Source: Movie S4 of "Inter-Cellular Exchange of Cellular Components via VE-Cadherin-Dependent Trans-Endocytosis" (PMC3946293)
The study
The authors culture human umbilical vein endothelial cells (HUVECs) and film fluorescently tagged VE-cadherin, the main adhesion protein of endothelial cell-cell junctions, to study how it is trafficked where neighbouring cells meet and what controls this.

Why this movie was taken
It is part of the tests of the small GTPase Rac1. HUVECs expressing VE-cadherin-EGFP were mixed with HUVECs expressing photo-activatable Rac1 (PA-Rac1), which is blocked until lit. Top row: constitutively active form (PA-Rac1-CA). Bottom row: dominant-negative form (PA-Rac1-DN). Columns appear to be green (VE-cadherin-EGFP), red (taken to be PA-Rac1; its fluorophore is not named in the text) and merge. PA-Rac1 is activated by the 488 nm laser, at the same power as used for imaging; activation is at time 0. Spinning disk confocal, 60x objective, single focal plane, one frame about every 36 s for about 29 min. The clock is printed only on the top row. No scale bar in the frames.

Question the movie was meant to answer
After light activation, where is each form of PA-Rac1 found over time, and how does its position relate to VE-cadherin-EGFP?

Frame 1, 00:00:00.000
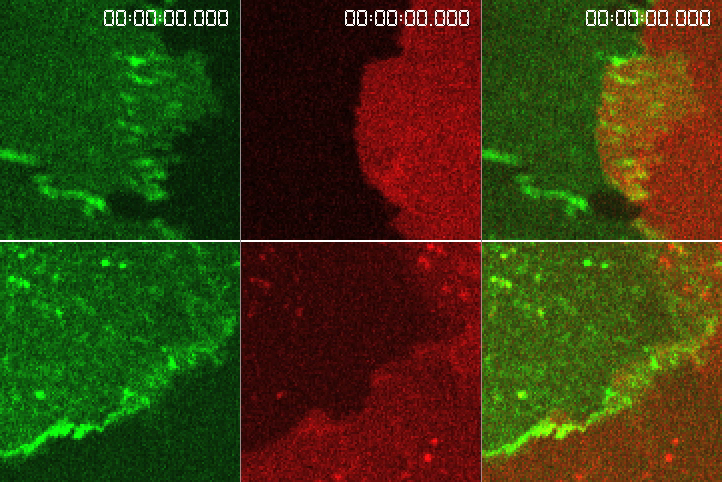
At this endothelial contact, VE-cadherin on each cell binds VE-cadherin on its neighbour, while catenins link its tail to actin. Junctions remodel as cadherin clusters, moves within the membrane and is internalised or recycled. Rac1, when GTP-bound, is known from other work to drive Arp2/3-dependent actin branching and lamellipodia. Here the tagged cadherin and PA-Rac1 are in different cells, so the tag reports one side of the contact while its partner, presumably endogenous VE-cadherin, is unseen. Blue light frees Rac1 from its caging LOV domain: the active form can engage effectors, whereas the dominant-negative form should sequester Rac activators. Imaging light also activates it, so time 0 is effectively the baseline.

The active-form cell borders two VE-cadherin-EGFP cells, joined to each other by their own bright junction. It already overlaps the larger of them: its convex margin reaches the outer edge of a band of VE-cadherin streaks, and that neighbour's membrane extends beyond them across the PA-Rac1 cell. A gap lacking both labels lies at the corner where the three cells meet. In the dominant-negative pair, VE-cadherin forms a compact line that broadens into a patchier overlap along the border; the bright puncta in that cell are probably vesicles. PA-Rac1 is largely diffuse in both pairs, with no clear junctional enrichment, though the dominant-negative cells contain some puncta.

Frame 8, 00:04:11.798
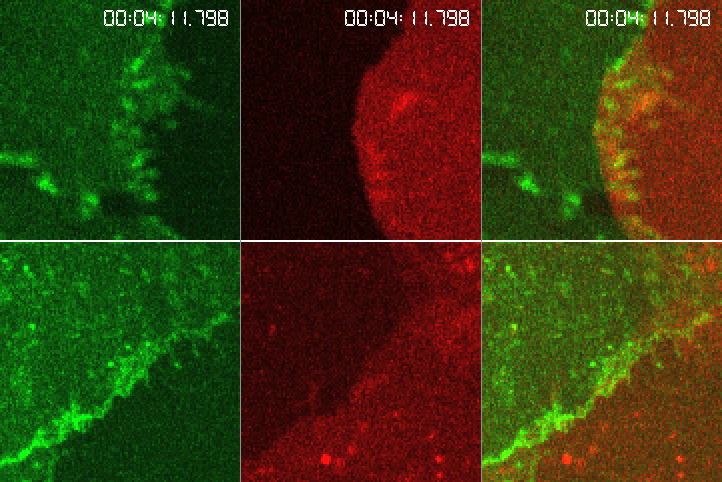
The active-form cell begins to concentrate PA-Rac1-CA within the overlap. Faint streaks appear near the VE-cadherin bars beside the gap from about 2.5 min, and a brighter patch forms beneath the inner part of the VE-cadherin cell's veil between 3 and 3.6 min, while the rest stays diffuse. This could be Rac1 recruited to active membrane, or simply thicker cytoplasm in a ruffle. The middle of the cell's margin stays still, but its upper notch fills in and its flank beside the gap spreads, covering nearly half of the unlabelled space. The VE-cadherin cell's veil withdraws, leaving finger-like tips.

The dominant-negative cell extends a rounded lobe across its neighbour, largest at about 1 to 2.5 min, then retracts it by about 3.5 min, leaving thin strands. Light therefore does not block protrusion at once; the collapse fits loss of Rac activity but also an ordinary protrusion cycle. Where the lobe crossed, compact VE-cadherin opens into a mesh, probably as the contact area widens. Farther along, the VE-cadherin cell's own edge withdraws, leaving fine spikes, probably retraction fibres still attached to the neighbour, and a narrower junction.

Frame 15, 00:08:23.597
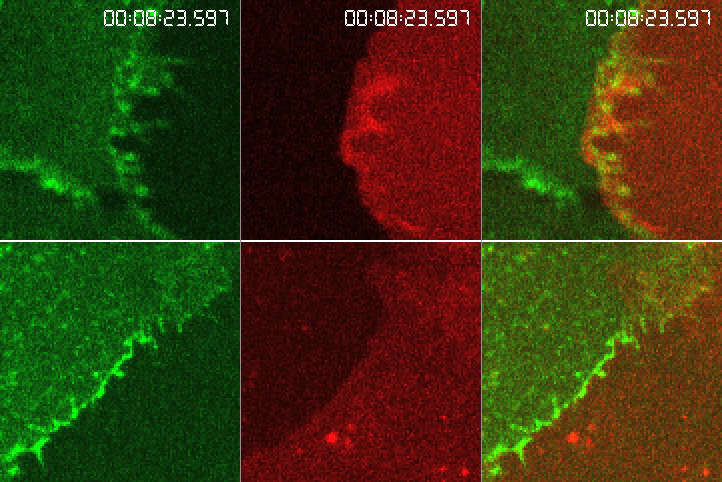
The active-form cell now shows PA-Rac1-CA patterned within the overlap rather than as one patch, while most of its margin moves forward and the VE-cadherin cell draws back. From about 7 min the signal curves outward from that patch, a second bright focus appears nearer the margin, and by 8:23 both follow the VE-cadherin fingers, with dimmer bays between them. Spread from one patch to several structures fits active Rac1 building up where the cells overlap and remodelling actin, though locally thicker cytoplasm could still contribute. One point of the advancing edge bulges ahead. VE-cadherin bars link into arches around VE-cadherin-poor holes, probably as the two membranes rearrange. The gap narrows further as the isolated cluster beside it joins the adjacent junction.

The dominant-negative cell loses its remaining strands and its margin smooths. Along it, VE-cadherin condenses from mesh into a thin line with short spurs, probably as the overlap shrinks. Farther along, the DN cell spreads beneath or over a diffuse VE-cadherin veil, so protrusion is not abolished. PA-Rac1-DN stays diffuse apart from puncta, without tracing the line.

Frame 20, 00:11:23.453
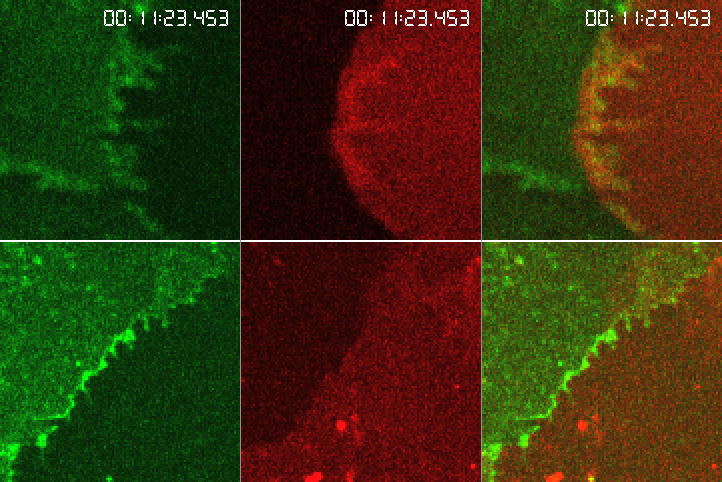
The active-form cell now carries PA-Rac1-CA mainly as a band just inside its margin. At about 9 min the signal curves around a VE-cadherin-poor hole; by 10 to 11 min that arc has flattened against the edge and extended toward the former gap, with a thin spoke following one long VE-cadherin finger. The match between PA-Rac1-CA and VE-cadherin is now at its closest so far. The margin advances and its notch fills in, consistent with active Rac1 supporting protrusion where the cells overlap, though a thicker rim remains possible. The neighbouring junction reaches the overlap and the label-free gap shrinks to a slit from about 9.6 min, probably through this spreading and cadherin re-engagement. VE-cadherin dims nearly everywhere in the last frame, so focus or bleaching may explain it rather than junction loss, and whether the slit is sealed cannot be judged there.

The dominant-negative cell also advances modestly, and the VE-cadherin line shifts with it toward the VE-cadherin cell. Spurs spread along the border as the veil narrows, and a straight strand appears at one end, perhaps membrane under tension. PA-Rac1-DN remains diffuse with moving puncta and does not trace the line. At 10:47 to 11:23 one PA-Rac1-DN body far from the junction coincides with a VE-cadherin-EGFP spot, possibly cadherin taken up from the neighbour.

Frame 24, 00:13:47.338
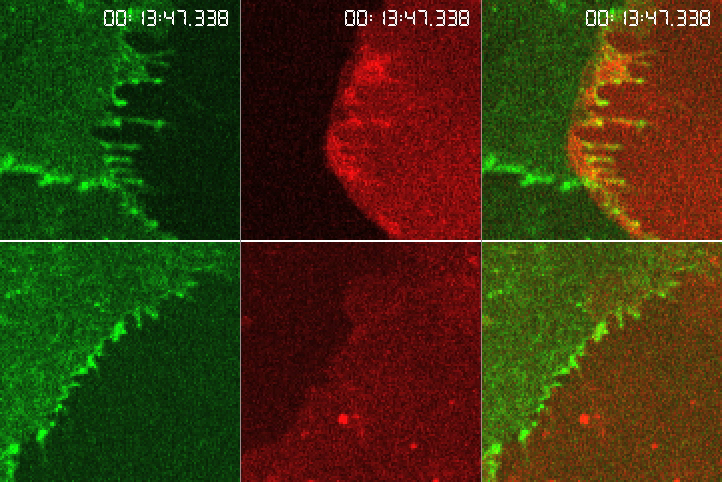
The active-form cell breaks its PA-Rac1-CA band into patches matching VE-cadherin architecture: one fills the mesh at one end of the overlap, a spoke tracks the long finger, and another lies among short parallel fingers near the closed gap. By 13:47 the spoke has split, leaving one patch at the finger's base and one along its outer part. PA-Rac1-CA also forms a thin rim beyond the cadherin, where the margin bulges slightly, so the match is partial. The fingers may be cadherin-rich folds or retraction fibres held to the neighbour, with active Rac1 supporting actin around them. VE-cadherin sharpens within one frame at 12:35, so the earlier dimming was mostly focus, and some new detail may be too. In that sharper view the last slit of the gap is gone and the junction is continuous.

The dominant-negative cell keeps spreading its broad lobe past the junction into the diffuse veil, again showing that protrusion persists. Elsewhere VE-cadherin breaks from a near-continuous line into short, spurred segments, and the straight strand disappears by 12:35, probably through retraction. PA-Rac1-DN remains diffuse apart from puncta, without marking this junction.

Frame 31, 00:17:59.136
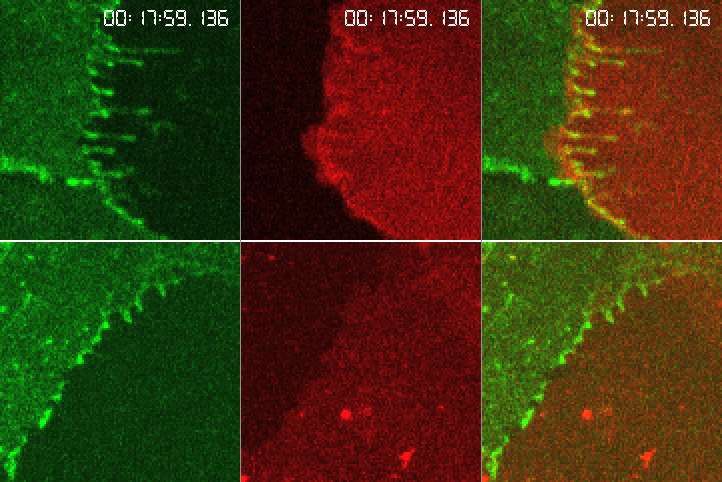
The active-form cell now spreads further over or under its neighbour, and the end of the long VE-cadherin finger begins to come away inside its outline. From about 14.4 to 18 min PA-Rac1-CA holds a discrete focus at that fingertip, about 1.4 times the surrounding cytoplasm, as a side piece of VE-cadherin splits off at 15 to 16 min and the finger behind the tip thins to a thread. This is probably an early step of trans-endocytosis, in which one cell takes in a piece of its neighbour's junction; the companion movies of this study show similar buds entering the neighbouring cell. A notch opens in the margin by about 15 min, then the flank on one side fills forward while the lobe near the former gap pushes out and becomes ruffled by 18 min. PA-Rac1-CA stays enriched in that lobe and among its fingers, but its upper patch fades as the VE-cadherin mesh there resolves into parallel fingers. This favours enrichment tied to transient membrane activity, though loss of a thick ruffle would look similar.

Along the dominant-negative border, the VE-cadherin line also shifts toward the VE-cadherin cell and breaks into separate clusters with spurs, perhaps under tension. PA-Rac1-DN remains diffuse; one body far from the junction coincides with a VE-cadherin spot in a single frame at 15:35.

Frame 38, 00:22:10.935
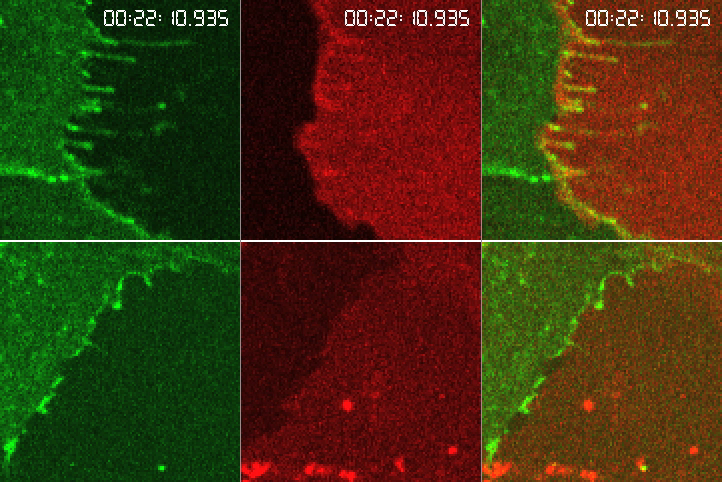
The active-form cell keeps advancing over or under its neighbour, and VE-cadherin is carried along. At 18 min its lobe protruded well beyond the cadherin; by 22 min the finger bases have nearly caught up, which suggests adhesions re-form or slide behind the edge. The flank below the former gap spreads fastest, shifting its VE-cadherin line outward and broadening it. The long finger's tip becomes an isolated punctum as its thread fades into the background, and it drifts deeper into the PA-Rac1 cell. The PA-Rac1-CA focus at that tip is gone by about 18.6 min, before the thread is lost, so active Rac1 marked the forming bud rather than the released fragment. In other cells Rac1 must switch off for macropinocytic cups to close (PMC8042924); a similar switch here is only a guess. PA-Rac1-CA streaks between the lobe's fingers fade, a patch by the middle fingers brightens from about 20 min, and a weak one appears on a finger at the three-cell corner at 21:35.

Along the dominant-negative border, VE-cadherin spurs link into scalloped arches, probably as membrane bows between anchored clusters, and the border shifts slightly toward the VE-cadherin cell. PA-Rac1-DN stays diffuse at the junction; bright, probably vesicular bodies gather far from it from about 19 min. One coincides with a VE-cadherin-EGFP spot in the last frame.

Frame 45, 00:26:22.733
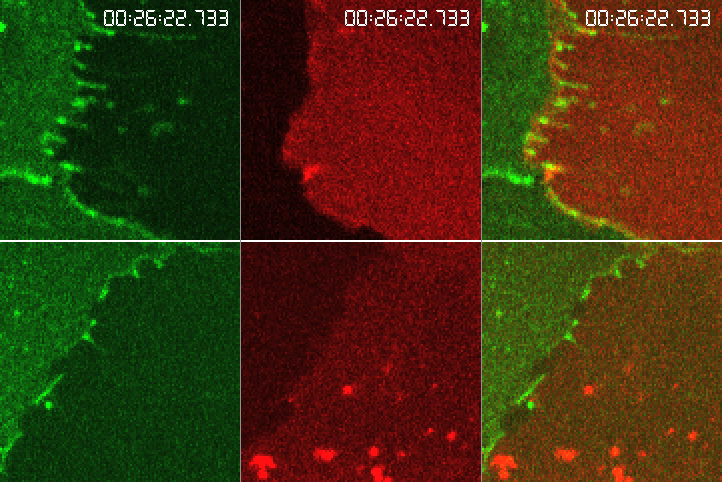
The active-form cell advances fastest in the lobe beside the corner where its two VE-cadherin neighbours meet, while the corner itself lags as a notch, and PA-Rac1-CA concentrates there. The focus, weak at first, is strong by 23:22, curves into an arc by 24 min and persists, lying largely along one VE-cadherin finger; streaks among the upper fingers fade. This again favours enrichment at changing membrane, though a folded ruffle could contribute. VE-cadherin bases catch up with the lobe's rim, and several fingers shorten, probably as the overlap resolves. The neighbours' junction shortens before the advance, and from about 25:10 its bright end no longer touches the active cell's VE-cadherin line, although dim cytoplasm still partly fills the space.

Along the dominant-negative border, VE-cadherin becomes a sparser row of clusters plus one straight strand. A VE-cadherin bud grows on the side of that strand from about 22:45, rounds up and separates by about 26 min beside the dominant-negative cell's edge, so buds can still form here. A faint PA-Rac1-DN spot lies near it, barely above background. Dark strips widen beside the strand and another opens farther up at about 25 min, perhaps tiny gaps or thinned cytoplasm. The earlier VE-cadherin spot stays close to a moving PA-Rac1-DN body until 25:46, strengthening the vesicle interpretation, then disappears from the plane.

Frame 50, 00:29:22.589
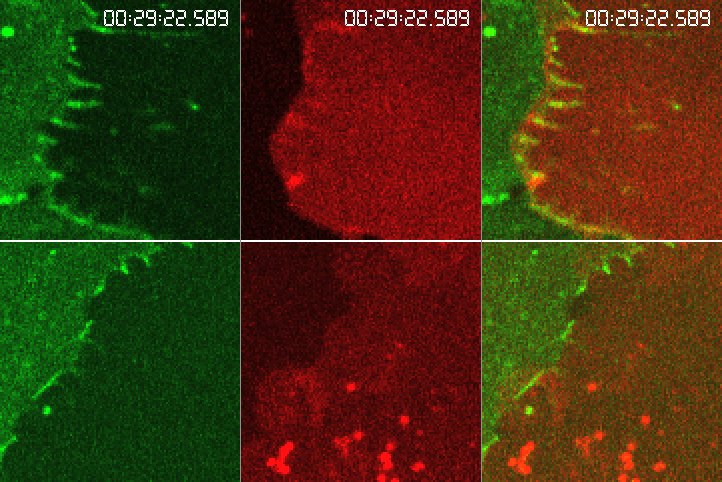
The active-form cell now moves its lagging corner forward, and its PA-Rac1-CA focus moves with it, becoming more compact while staying just inside the margin and partly over a VE-cadherin finger. The notch there fills and the edge rounds out, with finger bases following. Several VE-cadherin fingers above lengthen, probably because their inner tips stay anchored as the bases advance; faint PA-Rac1-CA reappears among them late. The detached VE-cadherin pieces remain within the PA-Rac1 cell's outline. The neighbours' own junction retracts further from the active cell, but the space at its end becomes free of both labels only in the last frame, so the separation of the junction is clear while a true reopened gap is not yet certain.

The dominant-negative cell raises a ruffled lobe over or under the straight VE-cadherin strand. It starts as a small spot at about 27:30, next to the bud that had left the strand, grows quickly after 28:45 and covers the dark strips there; the round VE-cadherin punctum lies within the lobe at the end, so it may be taken up. The dark area farther up widens. Protrusion thus persists, perhaps through incomplete Rac inhibition. PA-Rac1-DN brightens across the lobe, possibly from thickness, without tracing VE-cadherin.

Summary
Endothelial cells hold together through VE-cadherin paired across the contact and linked to actin, which Rac1 can remodel. Here VE-cadherin-EGFP and PA-Rac1 sit in opposite cells.

The active-form cell starts with diffuse PA-Rac1-CA. From about 3 min it concentrates PA-Rac1-CA within the overlap, patterns it around VE-cadherin arches and fingers (8-14 min), holds a focus at one fingertip as that tip comes away (14-18 min), then shifts it among lobes and a corner focus (18-29 min). Its margin advances almost throughout as the neighbour withdraws, and finger bases follow. A label-free gap at the three-cell corner shrinks from the start and is closed by 12:35; the neighbours' junction pulls away there after 25 min.

The dominant-negative cell raises and withdraws a lobe by about 3.5 min. Its border condenses from mesh into a spurred line (8 min), breaks into clusters (13-18 min), forms scallops (22 min) and ends sparse, with dark openings. That cell also spreads, by an area similar to the active-form cell, while its neighbour withdraws. Advance is therefore not specific to active Rac1; Rac inhibition was incomplete, other pathways suffice, or retreat of the neighbour allows it.

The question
After activation, the cell enriches PA-Rac1-CA beside and among VE-cadherin structures in the overlap, matching best at 8:23 to 11:23. The match is partial: PA-Rac1-CA also forms a rim beyond the cadherin, fades from persisting fingers (22:10), and ends as a compact focus near the corner (29:22). It marks a fingertip while the tip is separating, then leaves it. Transient enrichment at remodelling membrane, including a probable site of trans-endocytosis, fits better than stable binding to VE-cadherin.

PA-Rac1-DN stays mostly diffuse and in puncta, never tracing the junction (8:23 to 29:22).

The movie answers partly. The contrast between forms is clear, but it shows one region of each, without a volume marker to exclude thicker cytoplasm or an unlit control, and enrichment does not prove direct binding.

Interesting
1. In the active-form pair, a finger's side piece splits off at 15-16 min and its tip separates by about 22 min, both staying within the PA-Rac1 cell's outline. Companion movies of this study show similar buds entering the neighbour, and claudins cross between cells in double-membrane vesicles (PMC5557494), so trans-endocytosis is likely, though fragments left on the surface are not excluded. PA-Rac1-CA at the tip fades before the tether is lost. Surface antibody labelling, membrane and actin markers and electron microscopy would test this.

2. VE-cadherin spots coincide with PA-Rac1-DN bodies at about 11 and 15.5 min and again at 22-26 min, and a bud leaves the strand at 23-26 min. Trans-endocytosis may thus continue in the dominant-negative cell. Confidence is low: few events, in one plane, and some uptake may predate the light. Endosome markers, z-stacks and counts against unlit cells would test it.

3. PA-Rac1-DN bodies become larger and more numerous in view from about 19 min. Macropinosomes, lysosomes or aggregates are possible, as are bodies moving into the plane. The increase in view is clear, its cause unknown. Dextran uptake, LysoTracker and light-insensitive or unlit controls would separate these.

